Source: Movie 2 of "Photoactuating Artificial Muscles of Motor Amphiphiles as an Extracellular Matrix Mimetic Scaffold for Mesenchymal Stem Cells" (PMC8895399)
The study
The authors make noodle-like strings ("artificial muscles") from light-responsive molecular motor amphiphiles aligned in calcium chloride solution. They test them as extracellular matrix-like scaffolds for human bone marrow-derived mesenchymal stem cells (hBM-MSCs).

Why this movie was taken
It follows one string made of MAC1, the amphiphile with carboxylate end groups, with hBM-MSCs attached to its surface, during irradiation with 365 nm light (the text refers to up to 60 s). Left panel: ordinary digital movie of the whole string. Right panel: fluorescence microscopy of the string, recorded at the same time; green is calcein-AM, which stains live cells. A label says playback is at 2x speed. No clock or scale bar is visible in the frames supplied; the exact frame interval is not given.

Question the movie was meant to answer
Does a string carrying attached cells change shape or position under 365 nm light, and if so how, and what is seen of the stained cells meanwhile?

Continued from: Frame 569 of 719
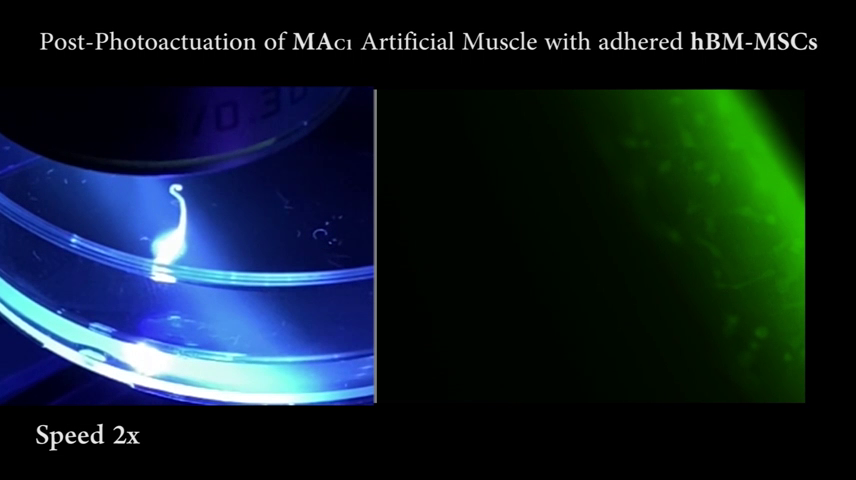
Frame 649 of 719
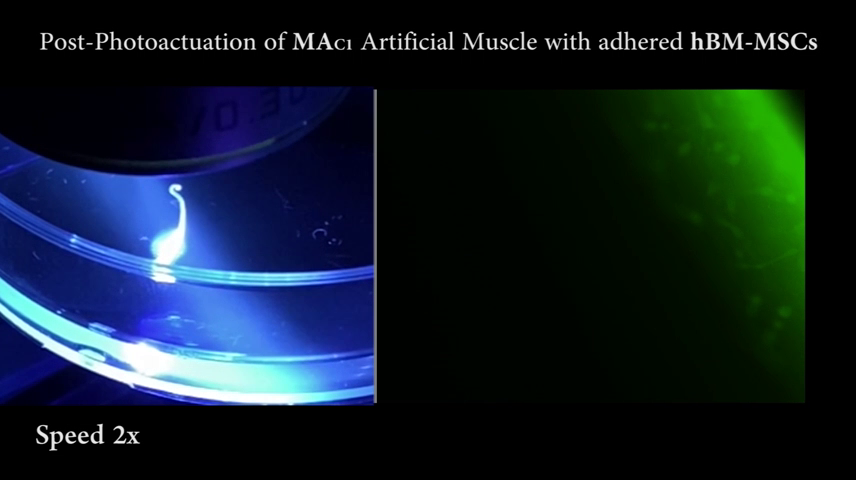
The string keeps turning ever more slowly, with its MSCs aboard. The longer shift than in the last interval reflects only the longer time covered; the pace is a little lower. Stained cells at the lower end move about 17% farther toward the cell-free medium than those near the top, and the line joining distant cells tilts by about one and a half degrees with less than 1% change in length. This stretch is still swung, not stretched.

The fading of stain deeper on the string travels with the cells. It therefore probably marks fewer attached cells or a surface curving out of focus, since uneven fixed illumination would stay put.

The folded lower end, the hook and the neck now look settled in the whole-string view, so the remaining motion is mainly a shared shift seen at cell scale. A light-driven bend approaching completion fits this, though slow drift of the string or stage could supply part of the late movement.

The compact cells and the long thin cell keep their shapes, neighbours and calcein, so they remain attached and membrane-intact.

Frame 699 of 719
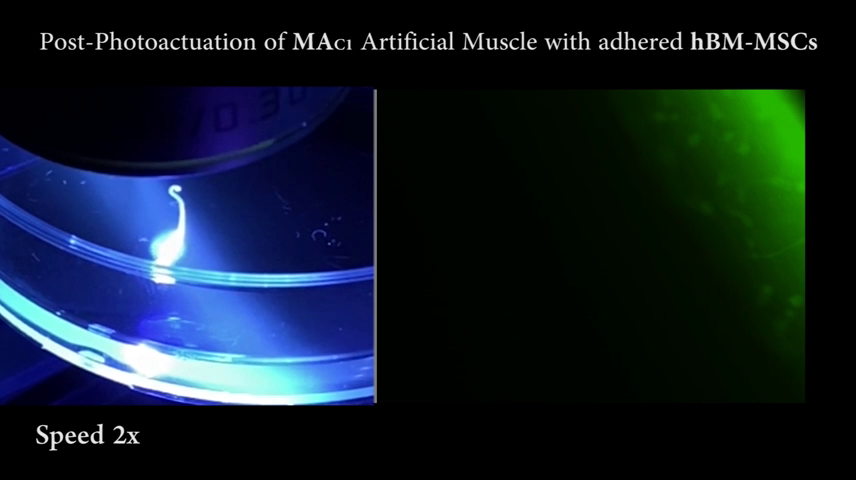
The string is still swinging with its MSCs aboard, but slowly: its turn is down to about a quarter of the peak rate and its travel to little more than half. The motion is winding down without having stopped. Stained cells at the lower end now move only about a tenth farther toward the cell-free medium than those near the top, and the line between distant cells tilts by only about half a degree. Shared shift therefore dominates. The folded lower end, the hook and the neck look unchanged here. Under a lamp that stays on, such a decline suits motors nearing their limit in the lit layer or a string resisting further bending, with some drift added.

The long thin cell turns with its neighbours and keeps its slender shape. A cell losing its grip would normally pull in its processes and round up, so its adhesions are probably holding, though the scaffold strains them little. The compact cells also keep their spacing and calcein, with dimming no larger than earlier flicker. This supports intact membranes over the exposure, not longer-term survival.

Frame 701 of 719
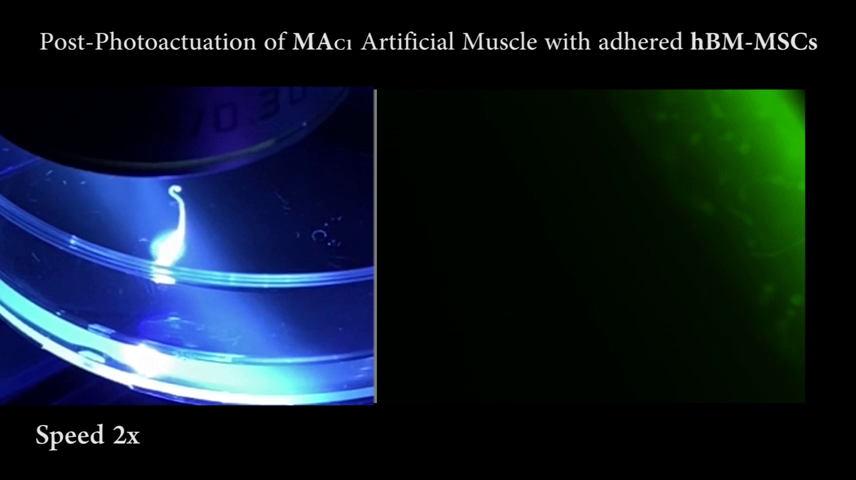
The string and its cells are effectively still over these two frames. Calcein-stained cells at the upper and lower ends stay in place to within a small fraction of a cell width, with no measurable difference between them. The slow swing seen over longer intervals would barely show in so short a time, so this is not evidence that the motion has reached a plateau or that the motors have finished isomerising. The hook, neck and base also keep their shape under the lit shaft.

The compact cells and the long thin cell keep their outlines, neighbours and dye, so they remain attached with intact membranes. Some cells look slightly crisper while the haze dims a little, but the change is no larger than earlier flicker and probably comes from exposure or video encoding. It shows neither cell spreading nor dye loss.

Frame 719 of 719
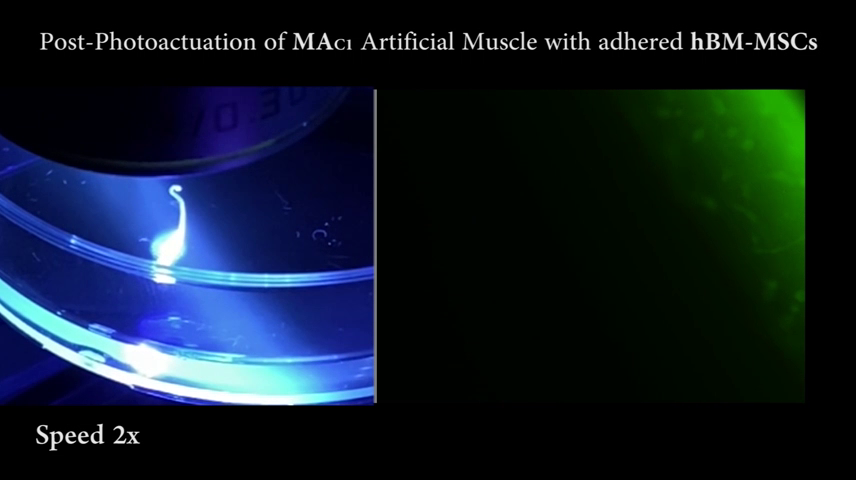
The movie ends with the string and its MSCs still creeping along. Stained cells shift by roughly half a cell width, the late pace continued, with little or no further tilt, so the turn has nearly run down but the travel has not fully stopped. The neck, hook and folded lower end keep their shape, with no recoil.

Over the whole movie, the imaged stretch turned by about 22 degrees and moved by many cell widths, while distant cells drew only about 4% closer together. The foot at the lower end folded in beneath the body as the hook and neck stayed put, so the string bent locally and did not simply pivot. Nearly all motion paused when the lamp left the string early on and resumed after it returned. That supports isomerised motors loosening the nanofibre packing, although one pause is not a full dark control and some drift may contribute.

The compact cells retain calcein and their neighbours. The long thin cell looks fainter and softer, probably from focus, haze or encoding, since its surroundings soften too. The MSCs therefore tolerated transport and light without visible detachment or acute membrane leakage, but strong bending strain and delayed near-UV injury remain untested.

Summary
Calcein-retaining hBM-MSCs ride on a MAC1 string that bends near its lower end. In related strings, 365 nm light changes the motor core and bends the scaffold toward the light (PMC12022091). At frame 1 only the base under the objective is lit, probably by the microscope. A movable shaft, probably the 365 nm lamp, arrives by frame 3. The magnified segment starts to turn slowly, almost stops at about frames 70 to 87 after the shaft leaves the string, and resumes about ten frames after it returns at frame 77.

The turn then speeds up to a peak of about 5 degrees per 100 frames (roughly frames 143 to 300). It slows steadily to about a quarter of that by frame 699, without fully stopping. The segment turns about 22 degrees in all and cells travel more than half the field width, keeping their neighbours. Meanwhile the string's foot, which first points sideways, folds in beneath the body (frames 143, 251, 297, 569), while the hook and neck stay nearly fixed. Elapsed time is unknown because no clock is shown.

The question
Largely answered. The string changes shape by bending near its lower end, and the imaged stretch swings with its cells. The foot folds while the hook stays put, so whole-string pivoting does not explain it. Three observations support light as the cause: motion stays slow at first, pauses while the lamp is away and resumes after its return. This is one unplanned pause, not a dark control, and some drift may contribute. The bending direction relative to the lamp is unclear.

Stained cells remain attached and recognisable, with no visible detachment. Their brightness above the local background does not fall from about frame 100 to 560 while the haze around them grows, which argues against large dye loss, although exposure changes limit this. Delayed injury is untested.

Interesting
First, haze along the string's edge brightens steadily and rises about fourfold relative to the cells. The same happens in the companion movie of a string made from another amphiphile (MAP1), even where few cells are visible. A calcium string made of a related switch gains emission near 526 nm after 365 nm light (PMC12022091), so the haze is probably scaffold fluorescence, with some lamp light, rather than leaked calcein. I am fairly confident of this. Cell-free strings, fixed exposure and propidium iodide would settle it.

Second, cells up to many cell widths apart keep their spacing to within about 4% while the string swings. The bend may be concentrated near the lower end, leaving these MSCs nearly unstrained; the small loss could be true shortening or tilt out of the image plane. I am confident of low strain here. Fiducial beads would map it, and YAP localisation or calcium imaging could compare cells at the bend with cells elsewhere.

Third, the turn slows although the lamp stays on. Motors in the lit layer may run out, or the bent string may resist. My confidence in the slowing is high and in its cause low. Repeated light and dark cycles, with the lamp then moved to the opposite side, would separate the two and supply the missing control.

